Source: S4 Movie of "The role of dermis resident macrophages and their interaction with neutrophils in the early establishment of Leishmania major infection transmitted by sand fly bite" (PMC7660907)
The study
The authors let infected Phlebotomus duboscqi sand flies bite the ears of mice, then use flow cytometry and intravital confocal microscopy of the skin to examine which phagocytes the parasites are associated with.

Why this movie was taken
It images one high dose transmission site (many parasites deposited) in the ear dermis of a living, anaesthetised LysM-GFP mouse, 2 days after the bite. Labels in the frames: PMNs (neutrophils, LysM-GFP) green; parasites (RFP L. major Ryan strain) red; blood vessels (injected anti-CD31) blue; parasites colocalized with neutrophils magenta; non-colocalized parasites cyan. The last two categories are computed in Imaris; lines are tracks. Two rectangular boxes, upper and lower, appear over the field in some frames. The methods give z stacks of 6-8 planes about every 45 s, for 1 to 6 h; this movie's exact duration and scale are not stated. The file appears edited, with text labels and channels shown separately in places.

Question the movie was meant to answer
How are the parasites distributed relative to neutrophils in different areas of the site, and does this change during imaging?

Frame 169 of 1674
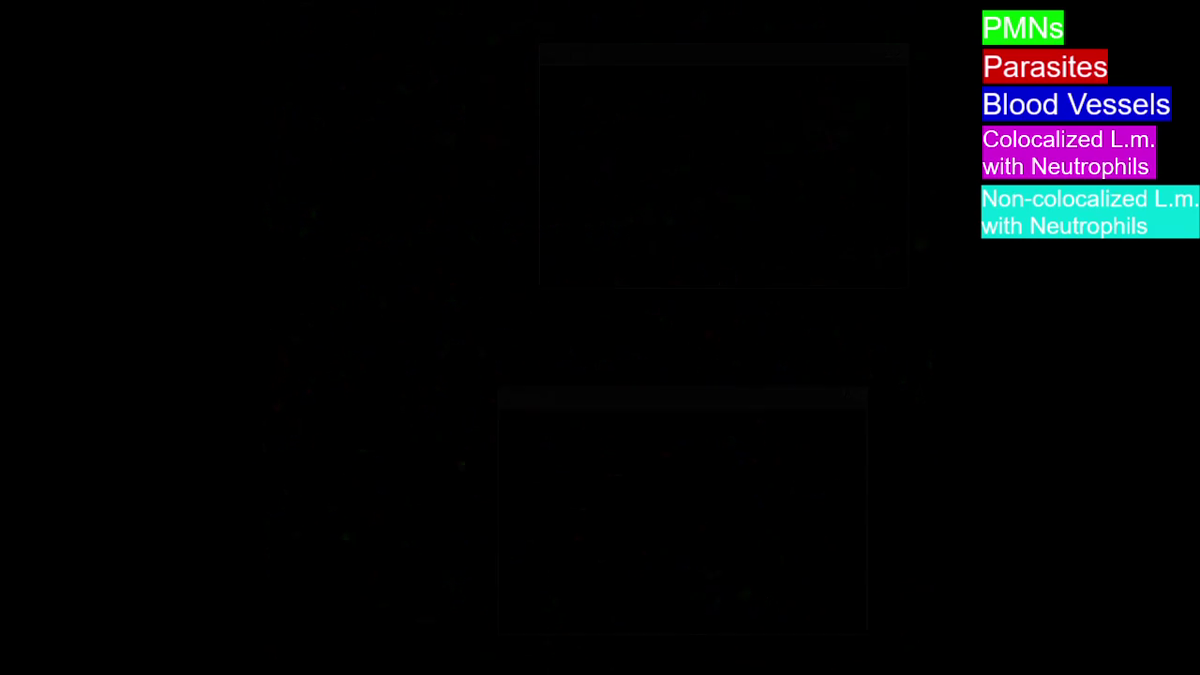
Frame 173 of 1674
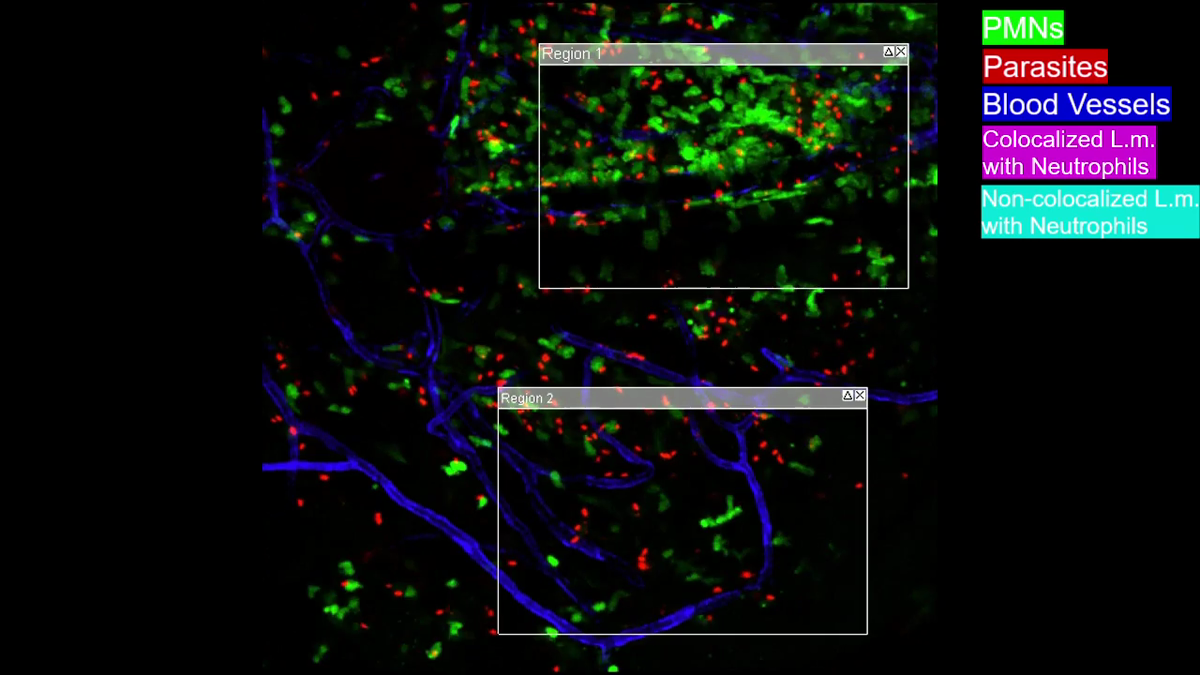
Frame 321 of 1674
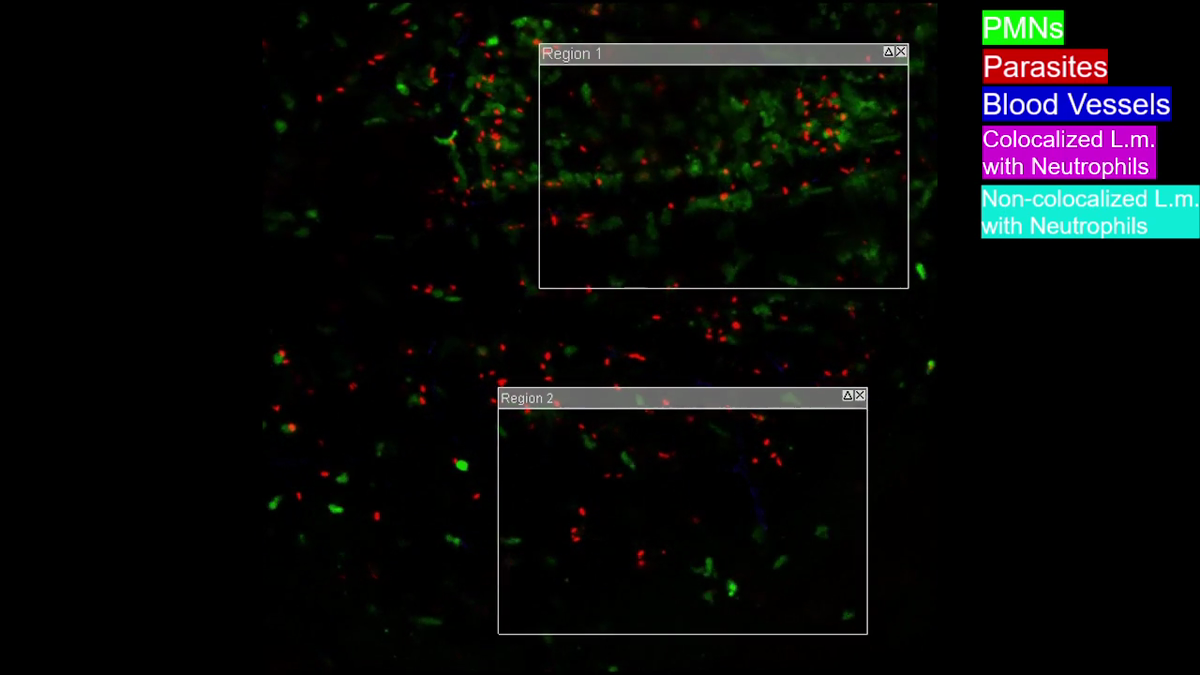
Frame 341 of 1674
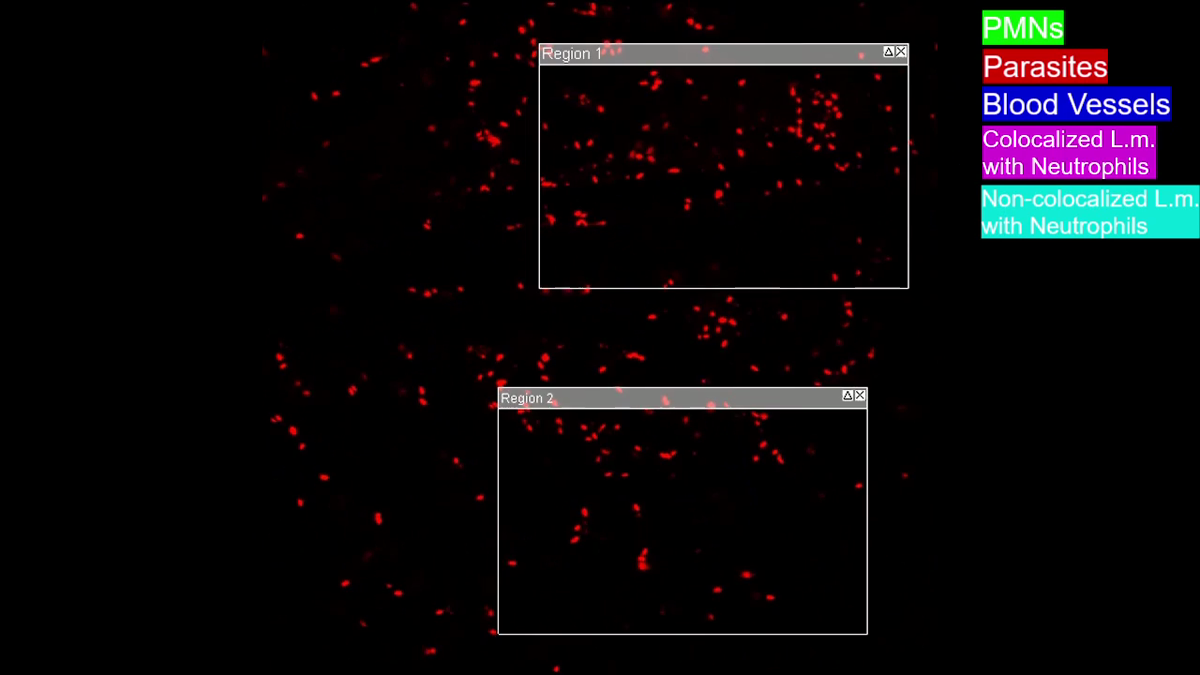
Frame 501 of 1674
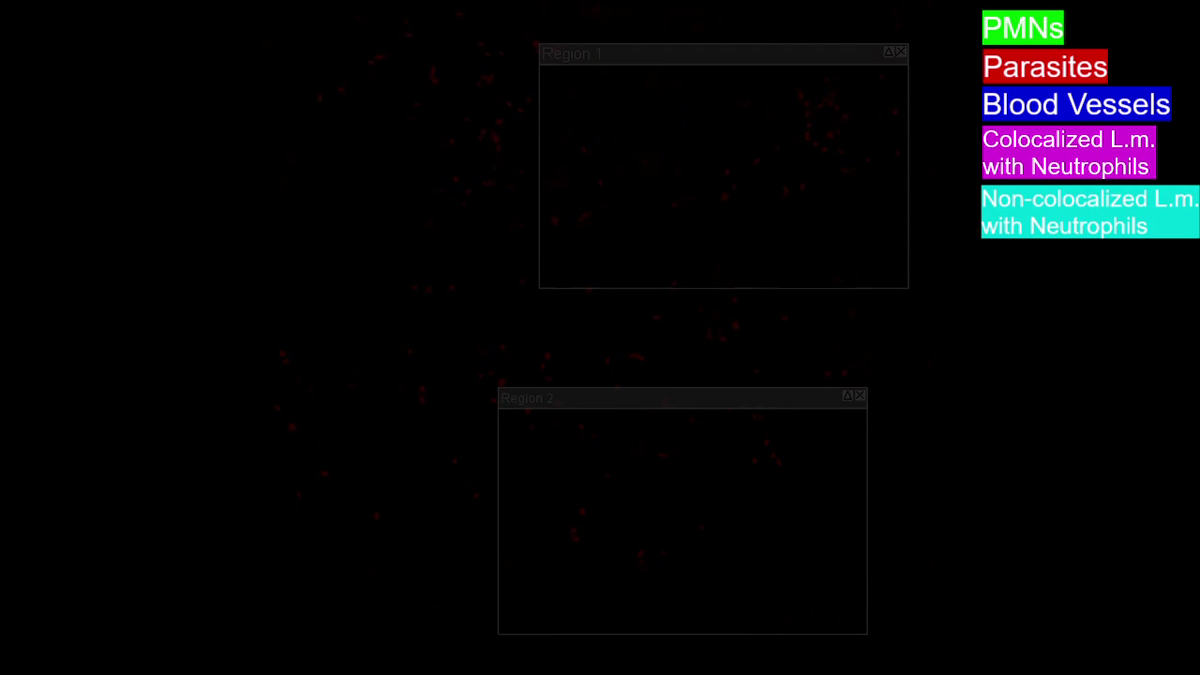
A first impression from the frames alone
A GFP-bright cell containing RFP enters from outside the field at mid-run and then stops, unclassified. Seen: this spot is empty of RFP early in each replay (341, 386). A GFP body is at the very edge by 243 and 576. A compact body with both GFP and RFP then holds the same place to the end (290, 321, 624, 767, 815, 1101, 1148). RFP alone appears there in 433, 481 and 1625. Inference: an infected neutrophil, or another LysM-positive host, may have crawled in with its cargo and arrested. Cargo delivery followed by stopping would be the step before handover to a sessile host. It lies outside the classified boxes, so the colocalization numbers miss it. The notes do not mention it.

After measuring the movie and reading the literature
Parasite-carrying green cell enters view, then stays put
Partway through the recording, one green immune cell carrying a red Leishmania parasite slides in over the right edge of the view and then stays within about 2 micrometres while its shape and the position of its cargo keep changing; nothing in the movie shows it handing the parasite on.

What cannot be tested comes first: this movie has no macrophage label, neutrophil-specific label, death dye or z stack, so cell identity, internalization and the cause of stopping are inferred. Everything below rests on one cell in one recording; its eight replays are the same event.

Two days after the bite, a cell green for LysM-GFP and carrying red parasite signal comes into view at the right margin, between the two analysis boxes, about 45% of the way through. It first shows as a sliver cut by the field edge, draws back slightly, widens to about 10 pixels and clears the edge. Nearby parasites drift the other way. Green and red arrive within one sampled step. The red is not green leakage: in the RFP-only replay this cell reads like a parasite, while most GFP-bright bodies read below 40.

It then stays within about 1.3 by 2 µm for 14 distinct sampled images, to the end, perhaps 10-15 minutes if the Methods interval applies. It is not inert: it puts out and withdraws a tail, and its cargo shifts. Its green falls to 0.79 of its early level, as in other green objects (0.67-0.83), so there is no sign of selective green loss; a brief dip recovers. The first reader's 'RFP alone' frames come from segments with green switched off.

The best reading is a living infected phagocyte, probably a neutrophil, that crossed the edge and paused. Only about 6 µm of travel is visible, so prior crawling is assumed. An infected monocyte is a serious alternative at day 2, as is capture by an unseen macrophage.

'The step before handover' is not supported. A second carrier pauses briefly and then leaves the field, so carriers come and go. Against my own reading, that carrier never stayed as still for as long: its tightest 14-image window spans 27 pixels, against 3 here. So the longer stop may differ from an ordinary pause, and one cell cannot settle it.

The source paper does not mention this cell; Fig 3C is at time zero and its boxes exclude the spot. The process is already there: Fig 4, S5 and S6 show infected neutrophils meeting macrophages. Slowing after L. major uptake is also in print. This is a sound sighting of a known kind of cell. A macrophage label, a Ly6G label and a longer recording past the margin would decide between pause and handover.

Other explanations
1. Infected LysM-GFP monocyte or monocyte-derived cell rather than neutrophil, about 30% as to identity only (overlaps the best explanation). For: a review says infected monocytes are a large fraction by day 2; compact cell. Against: GFP as bright as the brightest cells. Not separable here.
2. Capture by or attachment to an unlabelled resident macrophage, about 15%. For: S5/S6 carriers stop at macrophages; this cell rounds up, and its stop is longer than the second carrier's. Against: no selective GFP loss, tail still extended at 628. Untested for lack of a label.
3. Autofluorescent debris or GFP bleed-through, under 5%. Against: RFP-only comparison, changing shape, far-red within the range of GFP-only bodies. No true empty channel exists.
4. Focus or stage drift revealing a stationary object, about 5%. For: vessels dim strongly; field GFP falls to 0.69-0.83 over the stop. Against: neighbours move the other way; the clipped edge widens then clears.
5. Chance overlap of a GFP cell and a parasite at different depths, about 5%. Against: joint arrival and stay.
6. A pause cut off by the end of the recording: cannot be excluded; contained in the best explanation.

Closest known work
Nearest: PMC7660907 (source, opened): same label, parasite and skin; carriers meeting macrophages and handing on parasites at 24 h. Left as new: one carrier arriving at the margin of a 2-day site and stopping, unreported.
PMC8302578 (opened, passages): says neutrophil speed is drastically decreased with uptake of L. major, citing Peters 2008 (original not opened). Same: slow infected neutrophils. Differs: 1-3 h after infection, not 2 days.
PMC10443809 (opened, passages): intravital phagocyte-to-phagocyte transfer days into infection; different hosts, and transfer is shown.
PMC8172142 (opened, passages): review; infected monocytes by day 2; dermal dendritic cells arrest on infection.
PMC3280984 (opened, motility search found nothing; abstract only): dendritic cells capture infected neutrophils.

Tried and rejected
Bleed-through: rejected. Drift: rejected. Focus rise: unlikely given clipped entry. GFP loss with RFP persisting: rejected; green is off in the cited segments, and decline matches other GFP objects. 'Ordinary pause like the second carrier': only partly kept, since that carrier's tightest 14-image window is 27 px, not 3. Base rate of stopping: 44 double-positive tracks of at least 8 sampled frames, many under 5 px, but sessile parasites overlapped by passing cells and duplicate frames make it unusable as a rate. Motion control: the tracker follows the second carrier, range 42 px, path 88 px. S3 renders many neutrophils yellow in its first frames, so the double-positive test was not run there.

